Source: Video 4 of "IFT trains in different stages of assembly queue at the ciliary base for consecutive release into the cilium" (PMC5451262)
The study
IFT trains are large assemblies of IFT proteins and motors that carry proteins in and out of cilia. The authors tag IFT proteins with fluorescent proteins, bleach chosen regions with a focused laser, and film live cells to study where the IFT proteins at the ciliary base come from. Most of the work is in the green alga Chlamydomonas; this movie shows a mammalian cell line.

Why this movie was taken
To examine IFT protein exchange in primary cilia. Mouse IMCD3 cells stably express IFT88-YFP (shown in grey; brighter means more tagged IFT88). The focused laser was moved along one cilium to bleach the whole cilium and its base. The white arrow marks the ciliary base of that cilium; cilia of unbleached neighbouring cells serve as controls. Single panel, live fluorescence imaging. Stated acquisition is 5 frames per second, with playback at 40; the printed clock (mm:ss) runs from 00:00 to 01:29. No scale bar.

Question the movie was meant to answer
How does the IFT88-YFP signal at the base and in the cilium behave over time after bleaching, compared with unbleached cilia?

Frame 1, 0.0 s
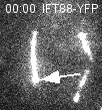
Each of these IMCD3 kidney collecting-duct cells carries a primary cilium, a microtubule axoneme grown from a basal body. IFT88 is a subunit of the IFT-B complex, so IFT88-YFP reports IFT material wherever it sits. In other work, IFT-B and IFT-A assemble into trains around the basal body and transition fibres, kinesin-2 carries them to the tip, and dynein-2 returns them to the base. The cell body holds a further, diffuse supply of IFT protein.

Here the targeted cilium is still unbleached: IFT88 fills it from the base at the arrow to the distal end, with a slightly broader accumulation at the base, as expected of a loading pool. The signal is saturated, so individual trains cannot be separated. Two neighbouring cilia are also loaded, each with a heavier concentration at one end, probably its base, and will serve as controls. Between the cilia only a faint haze remains, consistent with dilute IFT88 in the cytoplasm.

Bleaching both cilium and base will remove the fluorescent IFT88 from both local pools. Any signal that later returns to the base must then come from the cell body, whereas a base that only recycled its own IFT proteins would stay dark.

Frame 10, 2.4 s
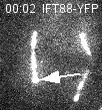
IFT appears to be running normally in the targeted cilium, and the bleach has not yet taken visible effect: IFT88 remains dense at the base and along the axoneme. Within about a second, the tip accumulation stands apart from the shaft across a gap poor in IFT88. By about 2 s that gap has filled, and another thin stretch lies near mid-shaft, behind a bright distal segment. Groups of trains with sparser stretches between them would look like this. Neither gap is seen to travel in so short a time, and outgoing and returning trains overlap, so direction cannot be read here.

Laser damage is an unlikely cause of the first gap, because IFT88 refilled it quickly. The lower neighbour's IFT88 also breaks into segments and rejoins, as expected of ongoing traffic. Saturation hides most trains, so only the gaps between groups of them show. The base stays loaded throughout, giving the pre-bleach reference.

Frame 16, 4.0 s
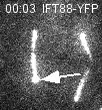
The bleach has still not removed IFT88 from the targeted cilium: base and shaft stay loaded, so this remains the pre-bleach reference, although saturation could hide a small loss.

The IFT88-poor stretch in that cilium persists near mid-shaft and drifts only slightly toward the base, by about a twentieth of the cilium's length in 2 s, while the distal segment lengthens a little in the same direction. A gap carried by anterograde trains should move toward the tip, and at the roughly 0.45 µm/s measured for several IFT proteins in IMCD3 cilia (PMC4171540) it should clearly have moved. More likely, the gap separates slowly returning groups of IFT88, or this section of axoneme is locally thin in IFT88 or slightly out of focus.

The controls keep trafficking. In the lower neighbour, the gap beside the basal accumulation fills, while IFT88 in the distal part stays sparse. The upper neighbour gains a faint extension at its thin end, probably IFT88 moving distally, though a small tilt of the cilium could look the same.

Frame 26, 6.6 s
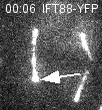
IFT continues in the targeted cilium, with no laser bleaching yet: IFT88 still fills the base and most of the shaft. The mid-shaft gap largely fills at about 4.5 to 5 s, then reopens at nearly the same level and spreads distally into a longer sparse stretch. The brief filling shows that IFT88 passes through this section. Its reopening in place suggests a section that is locally thin in IFT88 or slightly out of focus, more than an interval carried outward by trains. The shaft and the cytoplasmic haze also dim gradually under the imaging light, so saturation lifts and thin stretches become easier to see.

By 6.6 s IFT88 forms a distinct swelling at the tip, set off from the thinner shaft. The tip keeps its brightness while the shaft dims, so this is probably a real tip pool. In other work, trains pause and are remodelled there before dynein-2 carries them back.

Both controls keep their basal accumulations. The lower neighbour's distal IFT88 becomes patchy, with a small spot near its tip, so shaft thinning alone does not indicate bleaching.

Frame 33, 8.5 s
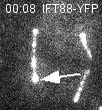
IFT88 at the tip of the targeted cilium is probably being repartitioned as trains turn around. The tip swelling first merges with a filled distal shaft. By 7.9 s it has become a compact spot with a sharp gap behind it, and by 8.5 s the cluster below has thinned and lies nearer the base by a little under a tenth of the cilium's length. That fits a group departing on dynein-2 while other IFT88 stays at the tip, although a lull in arriving trains would also leave a gap.

The mid-shaft gap narrows around 7.4 s, then is plain again at nearly the same level. Its fixed position still favours a locally thin or defocused section over an interval between outgoing trains.

Bleaching is still not evident: the base and proximal shaft remain loaded, and beading also appears in the lower control, whose distal IFT88 had partly refilled. The upper control also keeps its basal pool.

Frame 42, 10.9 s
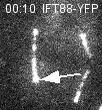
IFT still appears to be redistributing IFT88 along the targeted cilium, and no laser bleach is evident. Around 9.5 s the tip pool lengthens and IFT88 fills much of the space down to the next distal cluster. By 10.1 s the tip is compact again and the distal shaft has broken into small beads. One bead in the distal half creeps toward the base through 10.9 s, which probably reflects return on dynein-2, while another just below it shifts outward until the two meet. The cluster nearest the tip hardly moves. Such two-way traffic lets neighbouring beads merge and exchange identity, so I would not assign either to one train.

Near the base, the thin stretch between the basal pool and the proximal shaft fills in, leaving a continuous IFT88-rich segment. Trains leaving the base could do this, as could returning material. The base looks slightly less broad but remains loaded.

The lower control also thins and beads beyond its basal accumulation, and the upper control stays loaded, so the beading in the targeted cilium needs no laser effect. Slow fading under the imaging light, which lifts saturation, probably also helps the beads to show.

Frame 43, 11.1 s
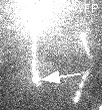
The bleaching laser has now come on, beginning just beyond the tip of the targeted cilium, so this is where the experiment divides IFT88 into a marked-dark local pool and a still-fluorescent pool in the cell body. The sudden flood around the tip within 0.2 s is laser light and the fluorescence it excites. It is far too fast and too wide, extending well outside the cilium, to be IFT88 arriving by transport.

YFP at the tip is probably already being destroyed, but the glare hides it. Bleaching leaves the IFT88 protein in place and should leave the motors running, so trains would continue to move unseen. The shaft and base are still bright, so the base has not visibly lost its pool. The shaft's apparent filling, and the thicker look of both controls, come from the raised background and say nothing about trafficking.

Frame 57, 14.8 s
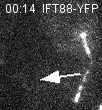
The bleach is complete: after about 3.5 s in which laser light swamps every cilium, the targeted one has lost all detectable IFT88-YFP from tip to base, including the dense pool at the arrow. The protein and axoneme are presumably still there, since bleaching destroys the fluorophore rather than the IFT complex, and dark trains probably keep moving. Disassembly of the cilium or emptying by transport would be unlikely to clear both shaft and base within a few seconds.

Both controls keep their basal pools, and IFT88 beads still line the lower neighbour's shaft, so the loss is local and not caused by imaging or a focus shift. With the glare gone, their thickened look at 11.1 s is confirmed as background.

The cytoplasm around the bleached base has also lost roughly 70% of its haze, against about 15% near the upper control. Scattered laser light has therefore probably bleached nearby cell-body IFT88 as well, so the first arrivals could include dark protein. No return is visible at the base yet, making this the baseline for recruitment from the cell body.

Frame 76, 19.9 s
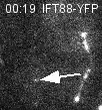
Fluorescent IFT88 may be beginning to reappear at the bleached base, but the first signal is ambiguous. A faint speck shows at the arrow about 2 s after the baseline, is lost in the noise, then returns as a weak haze and a small spot by 19.9 s. Taken over several seconds, a similarly faint spot also appears at the old tip position, and it starts at about the same time. No train is seen carrying IFT88 to that tip. Fluorescent proteins can recover from a reversible dark state within seconds (PMC4169462), so part of this first signal, at both ends, could be YFP that was dimmed and not destroyed. Unbleached IFT88 from the cell body docking at the basal body could account for the rest of the basal speck. A sustained rise at the base alone is needed to tell.

IFT continues in both controls, which keep their basal pools. In the upper neighbour, a distal cluster separates from the base and spreads outward by 16.4 s, probably outgoing trains; from about 18 s IFT88 there shifts back toward the base. The lower neighbour's shaft fills, then thins, leaving a distal cluster and a more compact base, so basal loading fluctuates even without bleaching.

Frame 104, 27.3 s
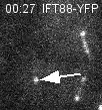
The bleached base is now recruiting fluorescent IFT88, almost certainly from the cell body. The signal at the arrow nearly disappears around 23.6 s, but from 24.9 s a spot persists, and by 27.3 s it is compact and more than twice as strong as a few seconds earlier. This is the sustained rise I was waiting for. The faint spot at the tip does not rise with it, so YFP recovering from a dark state cannot explain the new basal pool, although it may explain part of the early speck. A focus change is unlikely, since neither control brightens along with it. The thin cytoplasmic haze beside the base has also begun to rise while the haze near the upper control falls, consistent with unbleached IFT88 spreading in from the rest of the cell. New IFT88 is probably docking at the basal body and accumulating in the loading pool; dark trains may still be moving in the shaft.

In the upper control, IFT88 concentrated near the base spreads distally from 22.2 to 24.9 s, consistent with outgoing trains, and later becomes patchier. The lower control's shaft fills, then thins, with its base dimming slightly.

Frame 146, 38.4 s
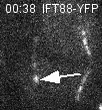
The newly recruited IFT88 is now entering the targeted cilium, so the refilled base is supplying trains and not just storing protein. A first weak cluster leaves the base at about 29 s and fades from view near mid-shaft. At about 33 s a clearer one pulls away from the base. It lies about a third of the way out at 35 s, three-fifths at 36.6 s and close to the tip at 38.4 s. This continuous outward run, at roughly a sixth of the cilium's length per second before it slows distally, fits a train group on kinesin-2. Another cluster leaves at about 37.4 s and is a third of the way out by 38.4 s.

The base holds steady from 27 to 32 s, strengthens by 34.7 s, then dips near 38 s, so recruitment keeps pace with most of this export. Base first, then shaft, is the order expected if cell-body IFT88 docks at the base before entering. It also shows that the bleached axoneme still supports transport. The base still looks smaller than its saturated pre-bleach pool.

Both controls keep redistributing IFT88: the lower one's shaft fills while its basal accumulation fades, and the upper one's basal spot weakens, so basal dips alone need no bleaching.

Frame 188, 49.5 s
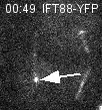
Recruited IFT88 has now travelled the full length of the bleached cilium. The cluster that left the base near 33 s slows as it nears the tip and settles there at about 40 s, and a small tip spot then persists until the end of this interval, probably a turnaround pool with dark IFT88 mixed in. Further clusters leave the base at about 42 and 46 s, and the one from 37 s passes mid-shaft by 41 s. Every movement that can be followed here is outward. That is what a bleached cilium should show when its only bright IFT88 enters from the base and any early returns are too dim to see.

The base keeps recruiting meanwhile: by 49.5 s its spot is compact and brighter than either control's basal pool. Both controls have faded, probably through imaging bleaching or a small focus change, so a general brightening cannot explain the recovery. The shaft stays dim because trains pass singly and may still contain bleached IFT88.

In the upper control, whose trains were never bleached, a cluster returns from the far end to the base between about 37.5 and 45 s, a clear retrograde run. In the lower control, IFT88 spreads from a compact cluster along the shaft.

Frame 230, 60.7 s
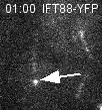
The recruited IFT88 pool is now roughly holding at the bleached base, probably because docking from the cell body balances departure into the cilium. The base rises modestly to a peak near 55 to 59 s, falls back by 60 s, and stays brighter than either control, although display saturation could hide part of any rise. Export continues. An earlier cluster reaches about three-quarters of the way out near 52 s, a new one leaves the base at about 53 s and another at about 59.6 s, and faint streaks move outward through the distal half from about 56 s.

The tip spot fades after about 50.5 s and is hardly detectable until about 58 s. Its IFT88 may have left on dynein-2, but no inward run is clear enough to show it, and the cilium shifts slightly over these seconds, so loss of focus at the tip is also possible. The shaft has not regained a continuous load.

In the upper control, a cluster runs from near the base to the far end between about 54.5 and 56.5 s, and IFT88 then shifts back toward the base by 60 s. The lower control fades over most of its length, perhaps through imaging bleaching or tilting out of focus.

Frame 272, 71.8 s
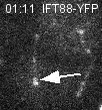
Trains supplied from the refilled base are rebuilding the tip pool of the bleached cilium, this time to about twice the brightness of the earlier tip spot. Faint IFT88 spans much of the shaft by 62.5 to 64.4 s, a compact tip spot is present from about 65 s, peaks at 68 to 71 s, and is dimmer at 71.8 s. This is probably a turnaround pool, with dark IFT88 mixed in. A cluster leaves the base at about 65.7 s and reaches mid-shaft by 70 s, so the mid-shaft signal at 68 to 70 s is outgoing; after that it hovers there and could include returning material.

The base stays loaded, then becomes broader and less intense by 71.8 s, extending toward the shaft, perhaps as a train departs or returns; one frame cannot tell.

The upper control keeps its base and a distal cluster. The lower control's shaft brightens again, so its earlier fading was not simply imaging bleaching. Improved focus may therefore help reveal the targeted shaft, but would not readily explain the tip spot's rise while the upper control does not brighten.

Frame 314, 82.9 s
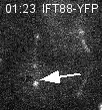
The recruited IFT88 is now circulating through the whole bleached cilium while cell-body supply keeps the base loaded. The basal broadening at 71.8 s was temporary: the base is compact and bright again by 73.6 s and stays the strongest signal, although it dims somewhat by 82.9 s, when the controls have dimmed too. Clusters leave it at about 72.4, 77 and 81.2 s. The first reaches mid-shaft by 74 s, and the last is an outgoing bead that lies a third of the way out at 82.9 s.

At the tip, IFT88 spreads inward into a short segment at about 76 to 77.4 s. From 78 s a bead sits just below the tip spot, stays there for about 2 s, and then shifts a little closer to the base by 81.1 s. This fits IFT88 being released toward the base on dynein-2 while some remains in the turnaround pool, although an arriving train that stalls there could contribute. In Chlamydomonas, arriving trains split apart and mix at the tip before new retrograde trains leave (PMC5662288).

Both controls also redistribute IFT88, but the lower one fades to a weak basal spot, so faint shaft signal remains a poor measure of how completely the cilium has refilled.

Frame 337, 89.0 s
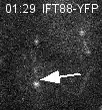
The base is still sending cell-body-derived IFT88 up the bleached axoneme. The outgoing bead of 81.2 s lies past mid-shaft at 84.0 s and about two-thirds out by 85.0 s, nearly stalls there for about 2 s, and then advances to just short of the old tip position by 89.0 s. This directional advance favours kinesin-2; its pause may reflect a real stop or overlap with returning trains. The tip pool fades as the cluster nears, so its IFT88 may have left on dynein-2; the final distal spot could include that material. Slow inward movement is detectable again alongside the outward runs in the last quarter-minute, as it was before the bleach, so returning trains probably now carry bright IFT88. Another weak cluster appears in the proximal shaft, probably a later departure.

The base remains compact and the brightest ciliary signal, while the upper control redistributes IFT88 and the lower one fades almost to background. Recovery therefore required fluorescent IFT88 from outside the bleached cilium and base, almost certainly from the cell body. The movie cannot exclude some recycling: returning dark IFT88 is invisible, and fluorescent returns look like new recruits.

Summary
IFT88, an IFT-B subunit, assembles into trains at the ciliary base, travels outward (in other work, on kinesin-2) and returns on dynein-2. Until about 11 s the targeted cilium held a dense basal pool, with shifting clusters and gaps along its shaft and a tip pool, as expected of two-way traffic. The laser came on at 11.1 s, and by 14.8 s base and shaft were dark and the nearby cytoplasm dimmed, while both controls kept their basal pools. Faint signal appeared at the base, and equally faintly at the tip, from about 16 s, perhaps partly YFP recovering from a dark state. The base alone then brightened from about 25 s, doubling by 27 s, most likely by docking from the cell body. A weak cluster left it at about 29 s and a clear one at 33 s, which reached the tip at about 40 s. At least eleven clusters left between 29 and 82 s, on average about 5 s apart. The basal pool exceeded the dimming controls by 49.5 s and then roughly held. A tip spot lasted from about 40 to 50 s, faded, and returned brighter from about 65 s.

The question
After bleaching, fluorescent IFT88 returns to the base first, then appears in the shaft and finally at the tip. The dark base at 14.8 s, persistent spot from 25 s, departing clusters at 29 and 33 s, tip arrival at about 40 s and strong base at 49.5 s show this. The controls dim over the same period, so neither focus nor general brightening explains the recovery, and the tip's unchanged faint signal shows that dark-state recovery does not explain the basal rise. The movie clearly answers the qualitative question: the base recruits IFT88 from outside the bleached region, almost certainly the cell body. It answers the rate and extent only partly, because pre-bleach signal is saturated, controls fade, nearby cytoplasm was bleached too, and one cilium was bleached. Some recycling cannot be excluded.

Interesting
1. The base holds recruits before visible export. About 4 to 8 s separate the sustained basal rise from the first departures, or about 13 to 17 s if the ambiguous early speck counts. This could reflect train assembly time, reported as about 9 s in Chlamydomonas (PMC11970479). Confidence is moderate, because early trains may be too dim to see. Photoactivating IFT88 in the cell body and timing basal residence and entry would test it.

2. Bleaching separates the directions of traffic. From 28 to 52 s only outward movement is detectable in the bleached cilium, crossing it in about 7 s, whereas the pre-bleach cilium and the upper control also show slower inward movement. Inward movement becomes detectable again only after about 72 s, long after the first tip arrival. Bright IFT88 may be diluted by dark IFT88 when trains mix at the tip, as trains do in Chlamydomonas (PMC5662288). Confidence is moderate for the directions and low for the cause, given noise. Unsaturated kymographs and two-colour IFT-B labelling would help.

3. Traffic is uneven even without bleaching: shafts fill and thin while basal pools fluctuate. In the bleached cilium departures are discrete, yet the base does not dip consistently with each one, so a train may take only a small share of the pool or be replaced quickly. Confidence is moderate for unevenness and low for the explanation, because tilt and saturation limit the measurement. Fast three-dimensional imaging with an axonemal reference marker could correlate basal intensity with each departure.

